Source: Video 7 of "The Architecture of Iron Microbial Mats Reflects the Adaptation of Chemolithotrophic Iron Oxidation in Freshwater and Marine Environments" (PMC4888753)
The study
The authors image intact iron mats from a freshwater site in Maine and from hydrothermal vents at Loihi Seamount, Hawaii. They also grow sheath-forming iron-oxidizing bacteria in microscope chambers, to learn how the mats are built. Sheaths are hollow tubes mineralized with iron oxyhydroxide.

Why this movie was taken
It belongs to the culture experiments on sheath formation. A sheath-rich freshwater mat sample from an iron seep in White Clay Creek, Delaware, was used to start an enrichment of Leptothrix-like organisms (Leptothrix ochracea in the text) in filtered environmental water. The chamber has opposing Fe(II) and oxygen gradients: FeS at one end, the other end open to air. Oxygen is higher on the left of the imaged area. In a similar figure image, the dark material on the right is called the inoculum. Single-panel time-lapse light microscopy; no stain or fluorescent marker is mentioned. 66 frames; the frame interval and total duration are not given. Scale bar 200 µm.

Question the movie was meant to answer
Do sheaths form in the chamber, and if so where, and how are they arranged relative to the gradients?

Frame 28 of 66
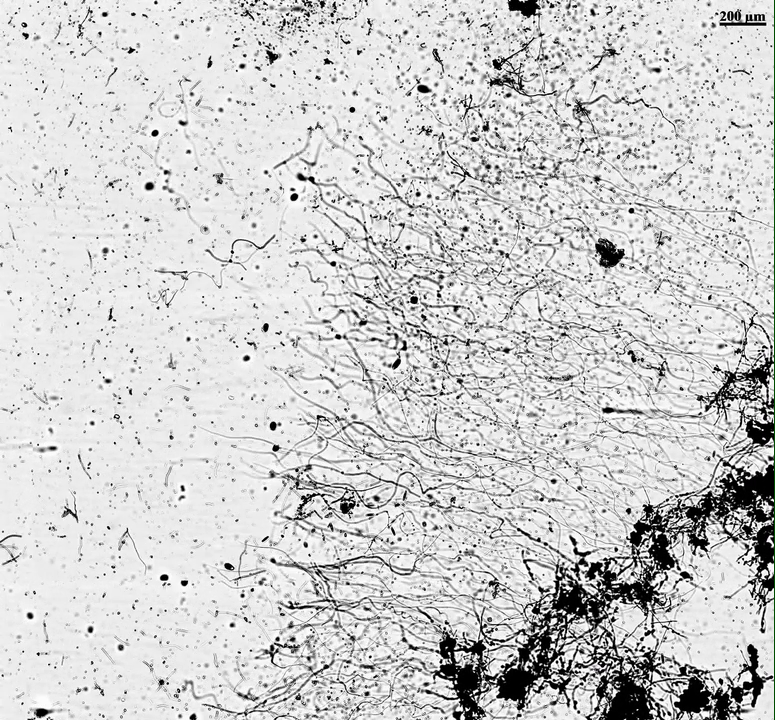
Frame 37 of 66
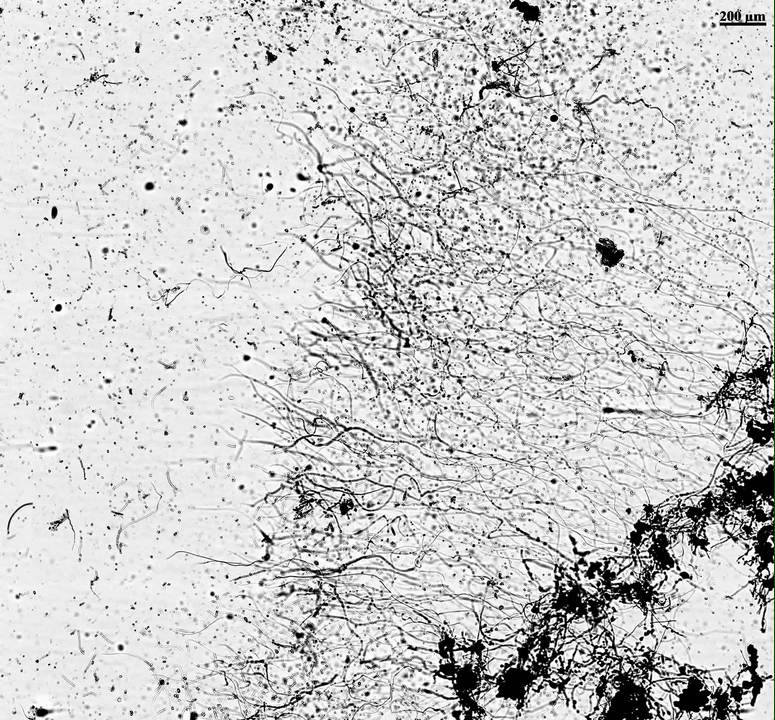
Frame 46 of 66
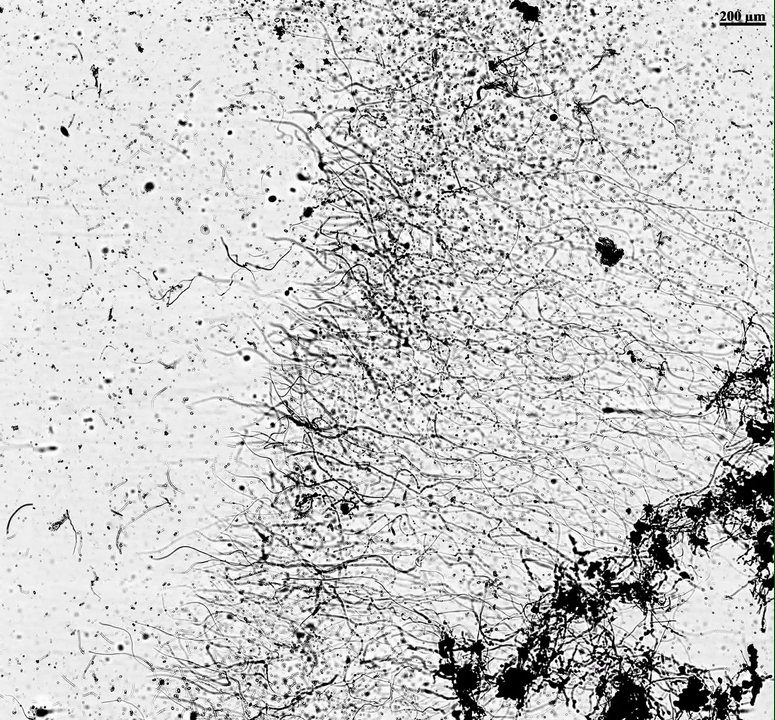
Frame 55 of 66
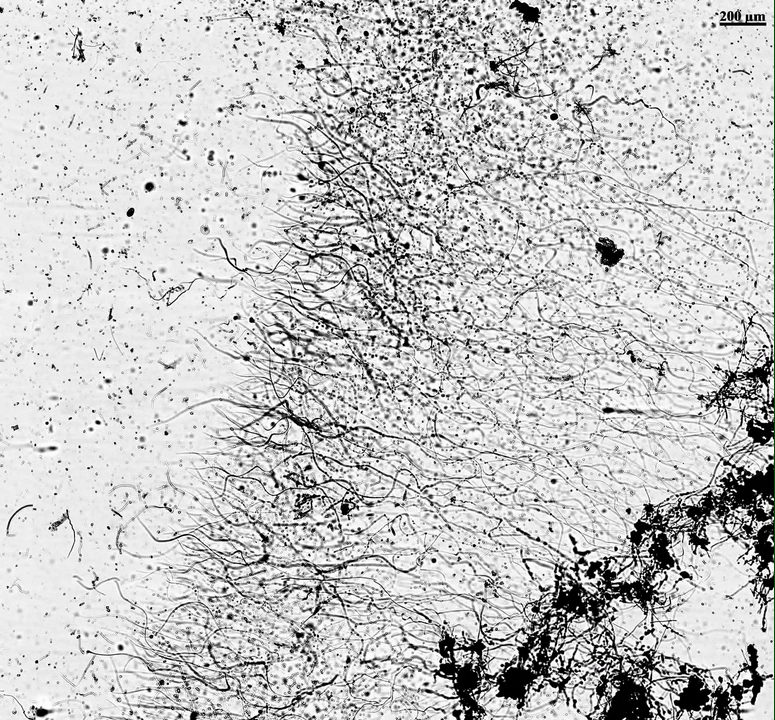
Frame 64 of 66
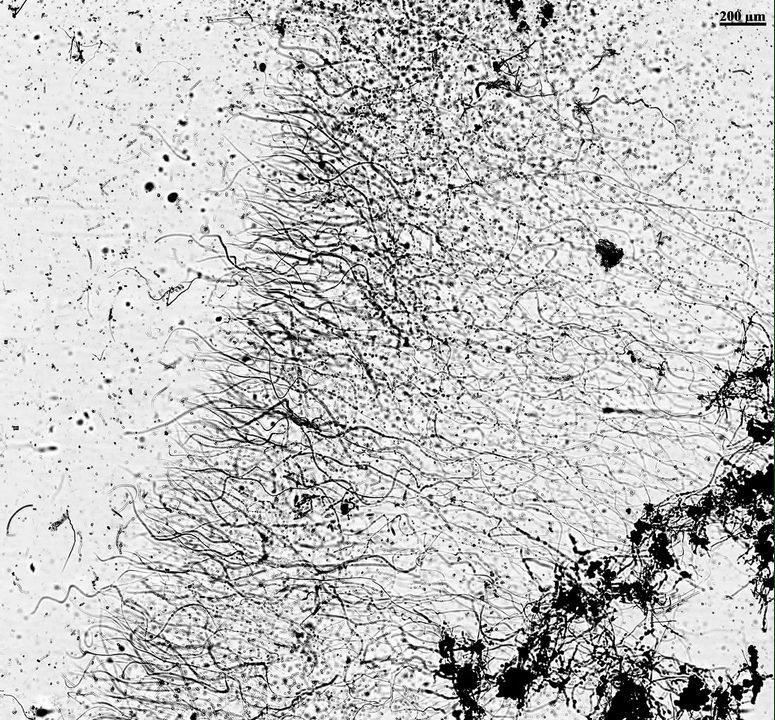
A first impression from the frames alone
Mineral loading is greatest in young sheaths near the front, not in the oldest sheaths. Seen: sheaths within a band behind the pale tips become thick and dark, and this band widens outward. Older sheaths beside the mat remain thin and pale. Inference: mineral builds up only while a stretch of sheath lies in a window with enough oxygen and Fe(II), then stops once the front moves on and oxygen there falls. The heavy band would record a slowly moving front, because slower advance gives more deposition per length. Bundling and abiotic oxide sticking to sheaths also contribute or could explain it.

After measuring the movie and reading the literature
Iron tubes keep darkening behind growing tips
In one movie of one chamber, about two thirds of the measured stretches of iron-coated bacterial tube lying within half a millimetre behind the growing front went on darkening after they were made, while stretches farther back did not; whether this is mineral on single tubes or new tubes joining old ones is only partly resolved.

Sheath-forming iron bacteria leave a hollow iron-oxide tube behind them. The source paper treats it as an instant record of the cells, and explains the dark band in its chambers by cells coiling or turning in place, packing more sheath into the area. The first reader proposed that individual young sheaths near the front carry more mineral than the oldest ones.

What speaks against a strong version comes first. Iron, wall thickness, oxygen and Fe(II) were not measured; sheaths are thinner than a pixel and their measured width did not change. Beside the inoculum some stretches are as dark as in the band. The per-stretch gain has a crowding control in one window only, frames 31-45. In frames 47-66 the gains inside the belt (1.18 and 1.07) are no larger than crowding could give.

The area pattern is clear. The front runs quickly, then slows. Sheaths made first stay at a low area darkness, while the region where the front slowed becomes three to four times darker, and the darkening belt follows the front. Much of this is more filaments per area: isolated filaments in the band read about twice as dark as old ones, less after allowing for crowding.

Following the same stretches gives the better test. Between frames 31 and 45, 31 of 47 stretches within 120 pixels (about 530 µm) behind the front gained more than 1.3-fold, against 23% of constant artificial lines placed in the same frames; the corrected median gain is 1.33 (CI 1.22-1.57). The 133 stretches 220-450 pixels back were flat, which also excludes focus or brightness change.

The cause is unsettled. Of 23 strongly rising stretches, 12 rise as ramps and 11 more like steps, so new sheaths joining old ones explain perhaps half. Twenty-four small non-filament dots 40-160 pixels behind the front also darkened more than artificial dots (1.58 vs 1.24), which suggests oxide settling on any surface; but dots at 0-40 pixels did not exceed control, and some may be living iron bacteria.

So the darker band is confirmed in darkness, not in thickness, and a deposition belt is partly supported, in one movie of one chamber. The other culture movies cannot test it; Fig. 9B,D look alike. The nearest paper, PMC4929540, shows abiotic loading of Leptothrix sheaths, even empty ones; others show heavier loading with age. What remains new is only the spatial limit that leaves older sheaths lighter. Electron microscopy across the band, gradient profiles and a dead-sheath control would settle it.

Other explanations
1. Bundling, new sheaths laid along old (0.3 as the main cause of per-stretch gain; certain to contribute). For: ropes visible; only 12 of 23 strongly rising stretches fit a ramp better than a step, while simulated ramps do so 84-90% and steps 0-3% of the time, so about half look step-like. Against: the other half are ramps, thin stretches gain too (1.50, n=13; 1.70, n=11), dots gain. Several additions in turn could mimic a ramp; random injected lines do not mimic sheaths following one another.
2. Crowding alone (0.05 for stretches; a large part of area darkness). Against: injected 1.08 vs 1.43.
3. Focus, drift, display (0.03). Against: old stretches and injected objects are flat in the same frames.
4. Cell-controlled wall thickening without passive oxide (0.15; overlaps the main explanation). Against: dots gain, though they may be living iron bacteria.
5. Oxide loss from old sheaths (0.03). Against: flat within each quiet window; long-run falls to 0.85-0.95 straddle the frame-45 shift.

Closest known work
NEAREST, PMC4929540 (opened): iron precipitates formed abiotically deposit on Leptothrix cholodnii sheaths, including cell-free ones. Same: sheath loading without the cell. Differs: bulk medium, no gradient, front or single-sheath time course.
PMC5529543 (opened): thin immature sheath first, thick encrusted later; Fe(III) minerals stick to cell-free remnants. Differs: later means more loaded, no spatial cut-off.
PMC12078188 (opened): older sheaths gain irregular outer coating; mineralized filaments coalesce. Differs: 8- and 93-day endpoints; again older is more loaded.
PMC5037351 (opened): time-lapse of sheath clumps, no loading measured.
PMC4888753 (source, opened): dense band at the gradient position; stalk thickening.
LEFT AS NEW: only the spatial limit, i.e. gain within about half a millimetre behind the front and none farther back, so older sheaths end lighter. Eight searches of open PMC titles and abstracts found no such measurement; paywalled work was not searched.

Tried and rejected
Long tracking to frame 66: band ratios mostly below 1 because filaments moved at frames 25-28 and 45; replaced by quiet windows. Width: below resolution and unchanged. A smoothed maximum-step statistic and an uncalibrated step-versus-ramp fit (steps fitted better in most rising stretches, ramps in 14 of 35 at 0-160 px... counted before calibration and including very dark ropes) were replaced by the calibrated fit on 23 stretches, which still leaves half step-like. The first dot result (1.4-2x) was partly crowding; the 0-40 px dot gain is dropped as equal to control. Dots at 480-560 px also read 1.82 over the whole movie, gained mostly by frame 32 when the belt was passing; no control was run for that span. A fixed fill-time rule was not pursued: 9-22 frames, cut off by the movie end. An injection control for frames 20-26 and 47-66 was not run.

